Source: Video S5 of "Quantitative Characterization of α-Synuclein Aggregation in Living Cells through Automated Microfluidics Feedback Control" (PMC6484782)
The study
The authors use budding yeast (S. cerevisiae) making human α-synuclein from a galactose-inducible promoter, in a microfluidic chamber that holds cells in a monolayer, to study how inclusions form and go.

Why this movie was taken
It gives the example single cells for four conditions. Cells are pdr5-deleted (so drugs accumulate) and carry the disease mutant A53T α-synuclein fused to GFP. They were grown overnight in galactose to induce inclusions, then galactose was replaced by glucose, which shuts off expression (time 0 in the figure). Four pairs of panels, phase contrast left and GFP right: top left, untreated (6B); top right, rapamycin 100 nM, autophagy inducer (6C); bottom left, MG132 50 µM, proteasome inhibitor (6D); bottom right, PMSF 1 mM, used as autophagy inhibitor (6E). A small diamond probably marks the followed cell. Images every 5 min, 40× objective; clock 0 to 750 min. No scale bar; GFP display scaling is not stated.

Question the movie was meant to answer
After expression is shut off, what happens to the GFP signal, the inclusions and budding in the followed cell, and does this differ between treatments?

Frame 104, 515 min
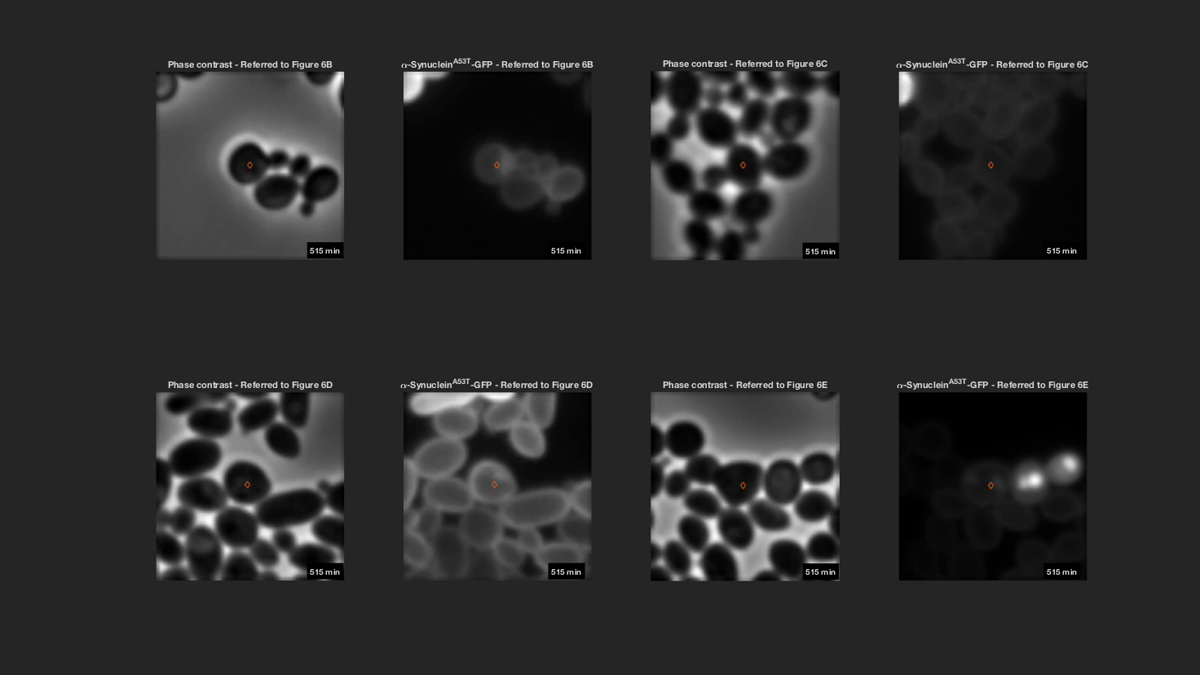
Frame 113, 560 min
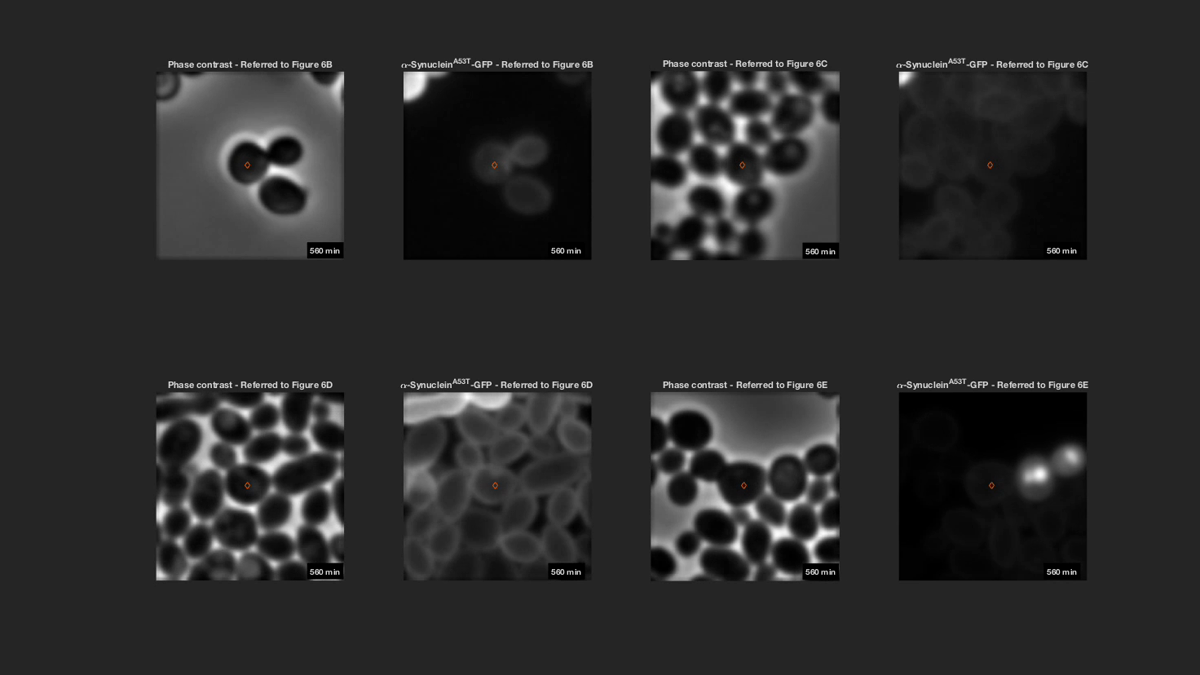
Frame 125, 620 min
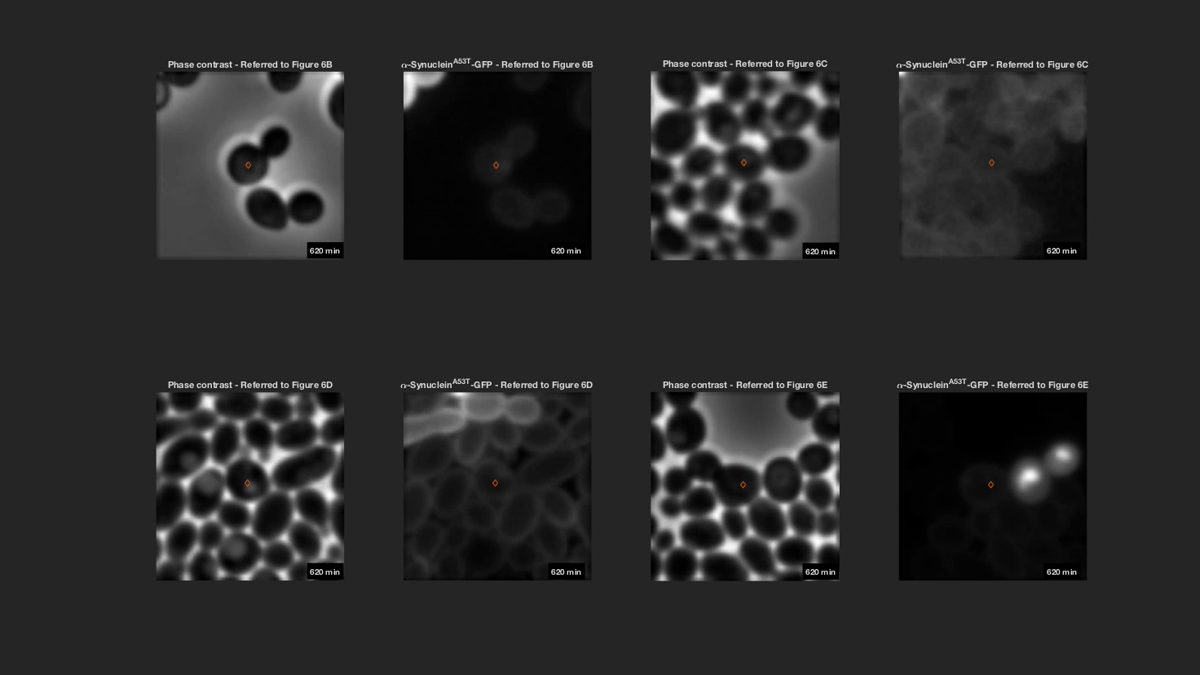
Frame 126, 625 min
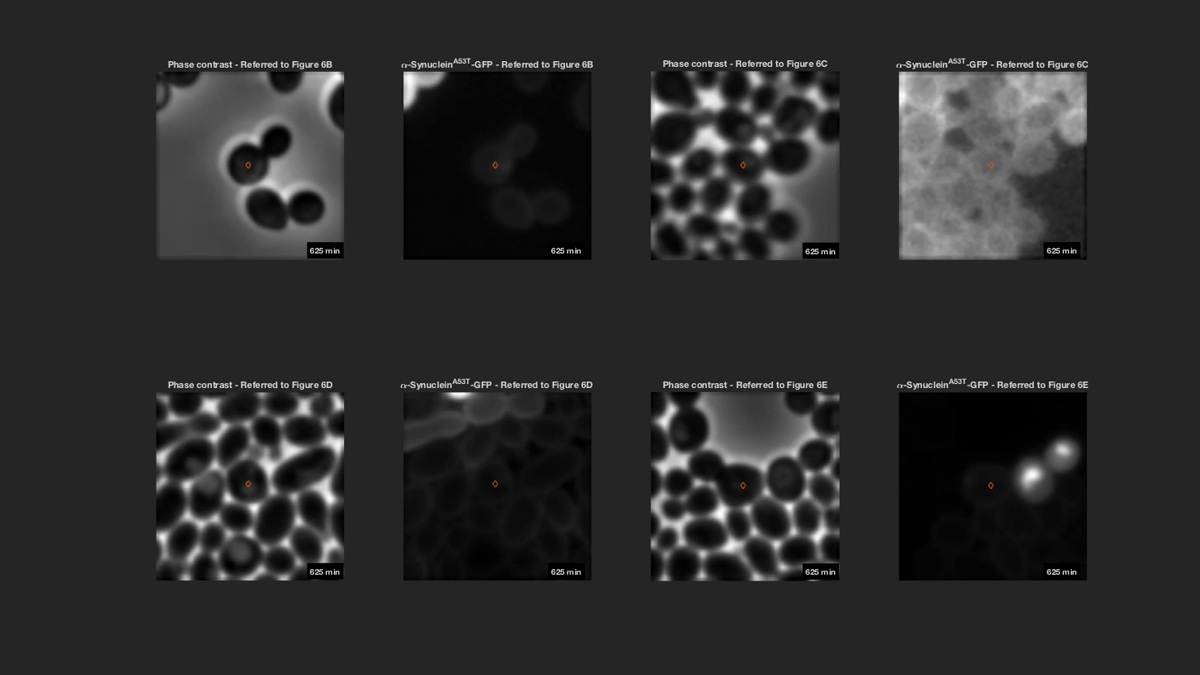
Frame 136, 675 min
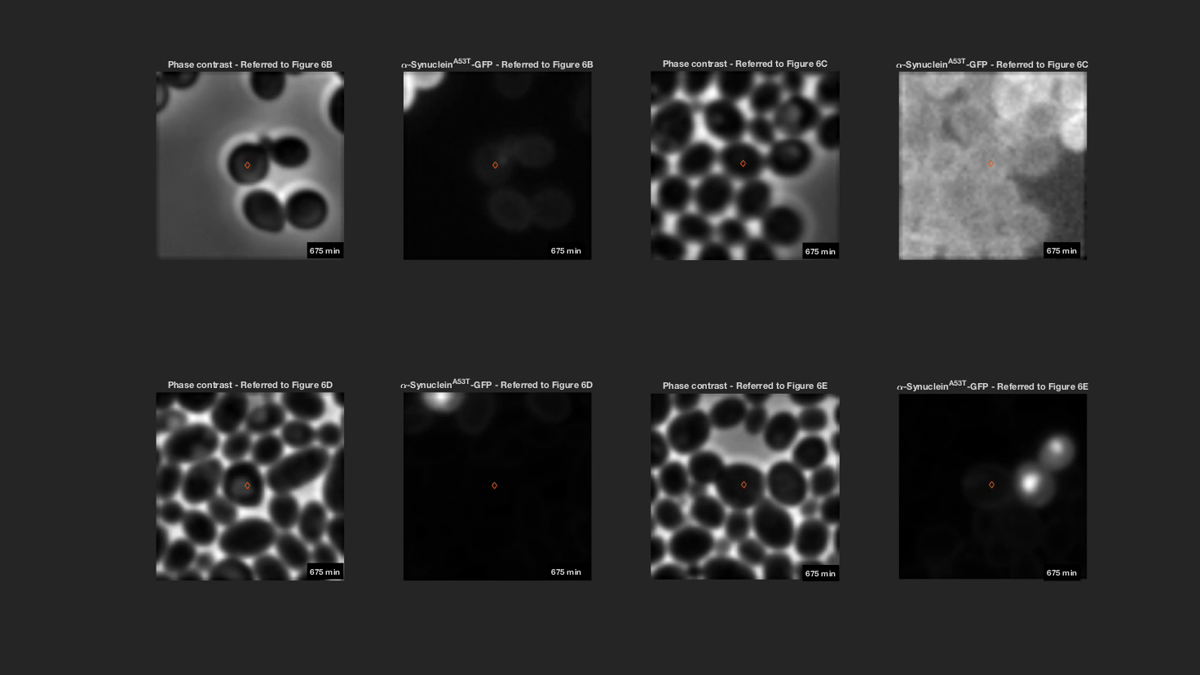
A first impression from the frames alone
A compact fluorescent focus returns in the untreated mother hours after her foci had gone. Seen: the signal is nearly uniform from about 210 min, a patch appears from about 480 min, and it becomes a compact mobile focus at up to about twice the rest of the cell. It stays in the mother through later buddings, while her daughters show none. Glucose should still repress the promoter, so new synthesis is not expected. Inference: residual seeds may have been hidden or out of focus, cargo may have gathered in a vacuole-associated body, or falling diffuse signal may have unmasked autofluorescence. If real, loss of visible foci is not loss of inclusion material.

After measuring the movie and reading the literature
Dim late spot in a "cleared" yeast mother
One yeast mother cell scored as free of α-synuclein clumps shows a compact fluorescent spot hours later, which may be a dim remnant that became visible as the rest of the cell faded rather than a clump that formed again.

The tests that would settle the cause could not be run: no z-stack, vacuole or Hsp104 marker, off-channel or unscaled images, and only one untreated cell.

What is seen: after galactose is replaced by glucose, the untreated mother loses its bright inclusions at about 200 min, where Fig. 6B draws its disappearance line. Late in the movie it holds one compact focus, 1.9-2.7 times the cell body at 625-750 min against 1.1 at 350-375 min. Two similarly dim neighbours have median residuals of 0.11 and 0.17, the mother 0.62. This is 1 of 4 followed cells; the PMSF cell keeps a weak patch past its plotted clearance, and the other two cannot be judged.

The stated timing is only partly right. From 395 to 610 min the patch mixes with brightness at the bud neck and new bud, seen at earlier buddings too. A focus clearly inside the mother appears at 530-550 min and again from about 615 min.

Whether it "returned" is open. Panels appear rescaled frame by frame, so I converted ratios with Fig. 6B. The interior measure shows no rise: 0.039 of the starting mean at 215-390 min, 0.032-0.039 to 560 min, then 0.014-0.019. But the wider radial measure rises from 0.026-0.030 to 0.044, and a sharper filter dips at 425-510 min and recovers. Synthetic spots as bright as the late focus were found in 22 of 138 clear-period trials, so they could hide; at four times, 104 of 138 were found. Against hiding, a constant spot as bright as at 520-560 min should have stood above the texture by 385 min. Averaged frames show weak maxima from about 305 min on a path towards the late focus, suggestive but partly following the cytoplasm; 215-300 min shows nothing convincing.

I favour a small remnant unmasked as α-synuclein is diluted into buds (about 55%), over re-formation (20%), a vacuolar or endosomal body (15%) and autofluorescence (7%). Which material it is remains untested.

In mmc5 one inclusion persists in a mother until about 20 min before the end; none returns, but the time is too short to test it.

The paper's text and Figs 5 and 6 report no late focus. The nearest known result is the single deposit that yeast mothers form after a few buddings and keep (PMC4635334). What is left as new is one cell whose visual clearance may not be complete.

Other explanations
1. Genuine re-formation or new gathering of residual α-synuclein, about 20%. For: radial measure and DoG rise around 485-530 min; age deposits form in mothers after a few buddings. Against: interior measure flat, neck overlap at exactly that time.
2. GFP or vesicle-bound α-synuclein in a vacuolar or endosomal body, about 15%. For: paper notes GFP stable in the vacuole; inclusions track endocytic vesicles. Untested: no vacuole marker.
3. Autofluorescence, about 7%. For: only 1-2% of initial signal late. Against: fades at least twofold from 520-560 to 710-750 min, though early values are neck-contaminated; absent in two neighbours. No off-channel.
4. Bud-neck overlap or polarised bud-site signal: explains much of the 395-520 min patch, not the interior focus at 530-550 or 625-750 min.
5. Focus change, marker or compression artefact, about 3%. Marker masked and focus beside it in many frames; focus-plane hiding earlier cannot be excluded without z-stacks, and would be a form of explanation 1 of the main reading (remnant present but unseen).

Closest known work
PMC4635334 (opened, passages), nearest: unstressed yeast mothers form a single Hsp104-marked deposit after three to four buddings, sometimes dissolving at first, kept by the mother in 98% of divisions. Same: one compact focus in a mother that has budded several times. Differs: Hsp104 marker, no α-synuclein shut-off. Left as new: only that one mother scored as cleared of A53T α-synuclein-GFP shows such a focus.
PMC4014446 (opened, passages): α-synuclein inclusions in yeast and their clearance, endocytic association; no late focus in the passages read.
PMC4496687 (opened, passages): review; shut-off clearance depends mainly on the vacuole.
PMC6052365 (opened, passages): review of the perivacuolar IPOD deposit.
PMC6484782 (source, opened).

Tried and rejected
Absolute display intensity over time: panels appear rescaled per frame. Maximum DoG out to r 11 px: dominated by cell edge and neck; its converted value falls throughout and was not used. First mmc5 crop cut off the followed cell, redone. First residual-map run failed, rerun. The rapamycin bright patch near 710-750 min lies beside the marked cell in a strongly stretched display and was not counted.

